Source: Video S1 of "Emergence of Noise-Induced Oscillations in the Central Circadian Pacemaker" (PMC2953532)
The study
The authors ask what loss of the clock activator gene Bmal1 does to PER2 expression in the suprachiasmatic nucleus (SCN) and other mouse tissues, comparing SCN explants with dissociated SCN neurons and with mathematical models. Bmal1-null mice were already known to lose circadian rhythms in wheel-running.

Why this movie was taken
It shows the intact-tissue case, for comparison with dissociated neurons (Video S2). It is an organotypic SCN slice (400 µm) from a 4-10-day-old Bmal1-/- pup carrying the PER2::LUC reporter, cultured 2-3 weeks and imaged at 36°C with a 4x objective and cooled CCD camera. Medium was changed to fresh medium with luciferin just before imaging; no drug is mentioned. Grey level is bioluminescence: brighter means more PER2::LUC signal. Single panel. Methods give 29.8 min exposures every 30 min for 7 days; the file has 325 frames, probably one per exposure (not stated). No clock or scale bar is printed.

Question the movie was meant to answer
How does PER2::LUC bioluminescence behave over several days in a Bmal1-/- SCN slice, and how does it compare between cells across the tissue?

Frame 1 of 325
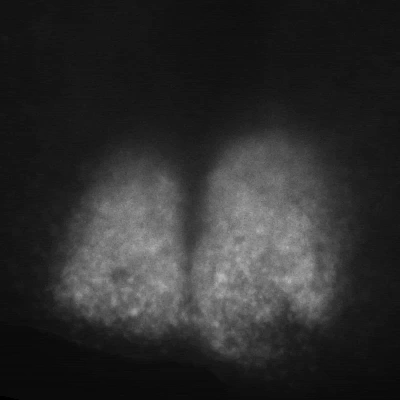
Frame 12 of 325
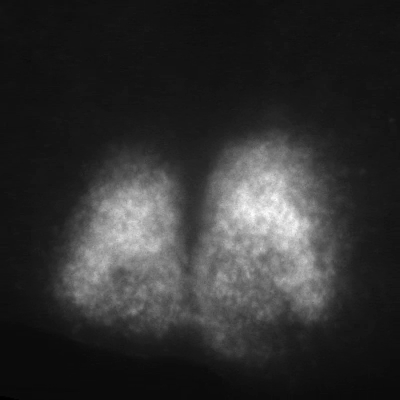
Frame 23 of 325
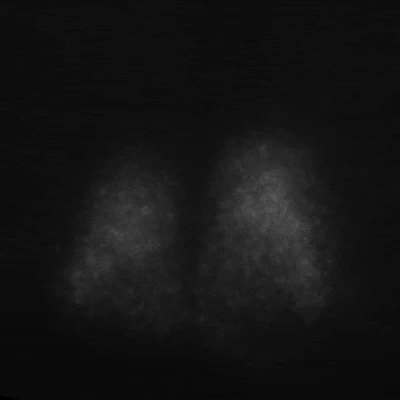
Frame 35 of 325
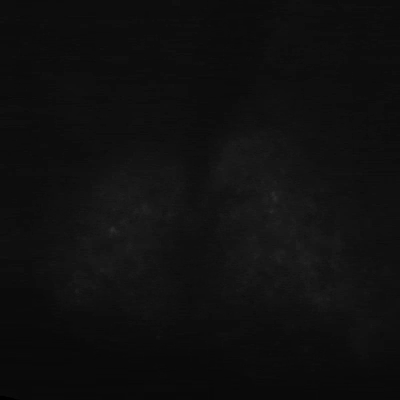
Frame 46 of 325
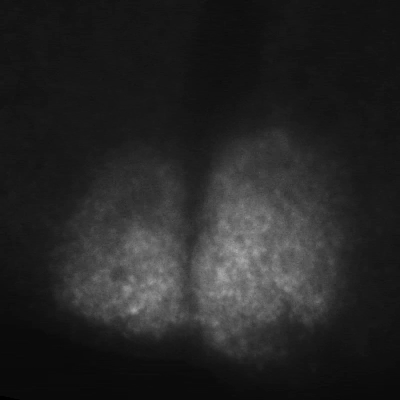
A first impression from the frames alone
Extra-SCN hypothalamus appears to brighten hours before the SCN, at a different phase. Seen: near the SCN floor (frame 38) and early in its rise (46, 47), the surrounding tissue has a diffuse glow bright enough to outline the dark ventricle. The surround is darker when the SCN is brighter (frames 10, 12, 56). Scattered SCN light should follow SCN brightness, so scatter alone does not explain this. Frame 1, also before a peak, shows a similar faint surround. Inference: neighbouring neurons, glia or ependyma may have their own BMAL1-independent PER2 rhythm, or a slice-wide signal may reach them first. The notes mention this once and do not follow it up. It bears on whether the SCN waves arise only from SCN coupling.

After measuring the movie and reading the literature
Tissue around clock brightens first, early only
In one brain slice lacking the clock gene Bmal1, hypothalamic tissue around the central clock starts its second-day rise in PER2 signal about 3.5 hours before the clock and peaks about 2.5 hours earlier, but this lead is seen in only the first two of nine waves, which suggests a fading response to the start of recording; that cause is untested.

The cause could not be tested: one slice, no second medium change, no isolated surround tissue, no raw counts. What follows about cause is inference.

The observation itself stands, in 2 of 9 waves. In wave 2 the surrounding hypothalamus turns up at frame 30 and peaks at 48, the SCN at 37 and 53: 3.5 h and 2.5 h at 30 min per frame. Of 155 surround blocks, 151 lead the SCN peak by at least 3 frames; they are neighbouring pieces of one slice. The SCN is not uniform: its ventral part trails the surround peak by only about 1 h. In wave 1, 103 of 155 blocks lead, with the start of recording cutting off the rise.

SCN scatter does not explain wave 2. Between frames 30 and 40 all 155 surround blocks brighten while 85 of 95 SCN blocks do not, and no off-tissue block does. The ventricle lumen rises about a third as much as the tissue, which I read as blur, and stands out as a dark band. This is light from the tissue, made without BMAL1.

The wider reading, a separate rhythm at its own phase, is only partly supported. In waves 3-9 the median surround lag is -1 to +2 frames. Left-flank excess over lumen drops from 3.8 to below 0.1, but the right keeps 0.3-0.8, and minorities of blocks lead in waves 4 (31/104) and 5 (25/155). A consistent lead at 20% of wave 2 would have been found; 10%, or a rhythm in phase with the SCN, would not. There is no evidence that the surround drives the SCN.

I favour, at 0.6, a response to the fresh luciferin medium with one day-later rebound. Medium was changed just before imaging and the authors discard 12 h for initial transients. Bmal1-null pituitary, cornea and liver traces in Fig 1A bump again about a day after a medium change, though with forskolin. Against this, null SCN under TTX spikes without rebound, and dispersed neurons rebound later and more weakly. If it is right, the finding does not oppose the paper's view that SCN coupling sustains the rhythm.

The paper's Fig 2A display hides the surround and I found no text on it. Nearest is PMC5299009: Bmal1-deleted mediobasal hypothalamus with a weak oscillation and early first peak. New here is only the same-slice timing, in one slice.

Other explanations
1. Scattered SCN light: in frames 30-40 155/155 surround blocks rise while 85/95 SCN blocks do not rise by more than 1 grey (32). Rejected for wave 2 (<0.04); sufficient for most of waves 3-9.
2. Camera offset, gain, stray light, display scaling: 0/12 off-tissue blocks rise, SCN falls at the same time (32). Against it fully: lumen rises about +1.1, read as blur. <0.03.
3. Compression: smooth rise over many frames with anatomical outline; limits only weak later signals. <0.03.
4. Lasting independent BMAL1-independent rhythm outside the SCN (first reader's inference): no majority lead in 7 of 7 later waves; but leading minorities in waves 4 (31/104) and 5 (25/155), a residual near 1 grey in waves 5 and 7, and the blind spot for in-phase or <20% rhythms keep it alive. About 0.15.
5. Slice-wide signal reaching the surround first, or surround driving SCN: order fits 2 waves; 7 later SCN waves start without a majority surround lead, and the earliest strong SCN rise is ventral (4, 16). About 0.05.
6. Luciferin entry, ATP or reporter chemistry: a global change would not raise surround while SCN falls; regional chemistry untested. About 0.1.
7. Carry-over of phase from the animal or earlier culture instead of medium change: untested; 2-3 weeks of culture and damped tissue make it less likely. About 0.07.

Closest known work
Nearest: PMC5299009 (opened in passages). Bmal1 deleted from most hypothalamus except SCN; mediobasal hypothalamus explants keep a weak unstable PER2::LUC oscillation (202 v 482) with an earlier first acrophase than controls. Same: Bmal1-deficient non-SCN hypothalamus, weak early cycles, early first peak. Differs: separate adult explants, photomultiplier, conditional deletion. Left as new: same-slice timing against a Bmal1-null SCN, in one slice and two early waves.
PMC2745382 (opened in passages, 25): wild-type arcuate, DMH and third-ventricle ependyma rhythms damp in about 3-5 cycles; arcuate and DMH phase follows cull/culture time, unlike SCN.
PMC3084722 (opened in passages, 24): extra-SCN hypothalamic rhythms damp in about 2-5 d; Vipr2-/- cultures reset by culture procedure.
PMC6170461 (opened in passages, 27): medium exchange shifts SCN clock-gene rhythms; SCN with intact clock genes.
PMC4760943 (opened in passages, 26): Clock-/- tissues rhythmic after forskolin; another gene.
Searches 13-15, 21-23, 29, 30: no same-slice report found; open titles/abstracts only.

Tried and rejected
Against my reading: minorities of surround blocks lead in waves 4 (31/104) and 5 (25/155); surround-minus-lumen near 1 grey in waves 5 and 7; right flank stays 0.3-0.8 above lumen; 44/95 SCN blocks turn before frame 37 and 10/95 rise early; lumen rises about 1.1 (32). TTX null SCN shows a spike without rebound (18, 34). S2 dip and rebound are later and weaker (9).
Dropped: my first wide lumen box overlapped the ventricle wall, replaced by a narrow one (32); scatter-model peak times of 42-46, because the model forces the right lateral residual negative near frames 12 and 57 (4); leave-one-wave-out maxima in waves 5 and 7 (0.4-1.3) as evidence of a later lead (16); S2 per-cell troughs, broad and confounded by cell movement and an abrupt drop near frame 120 (9); lateral-right blocks seeming earliest (half-rise 36-39), too few and dim (16). Cell type (neurons, glia, ependyma) cannot be told; the rise is broad, not confined to the ventricle wall.

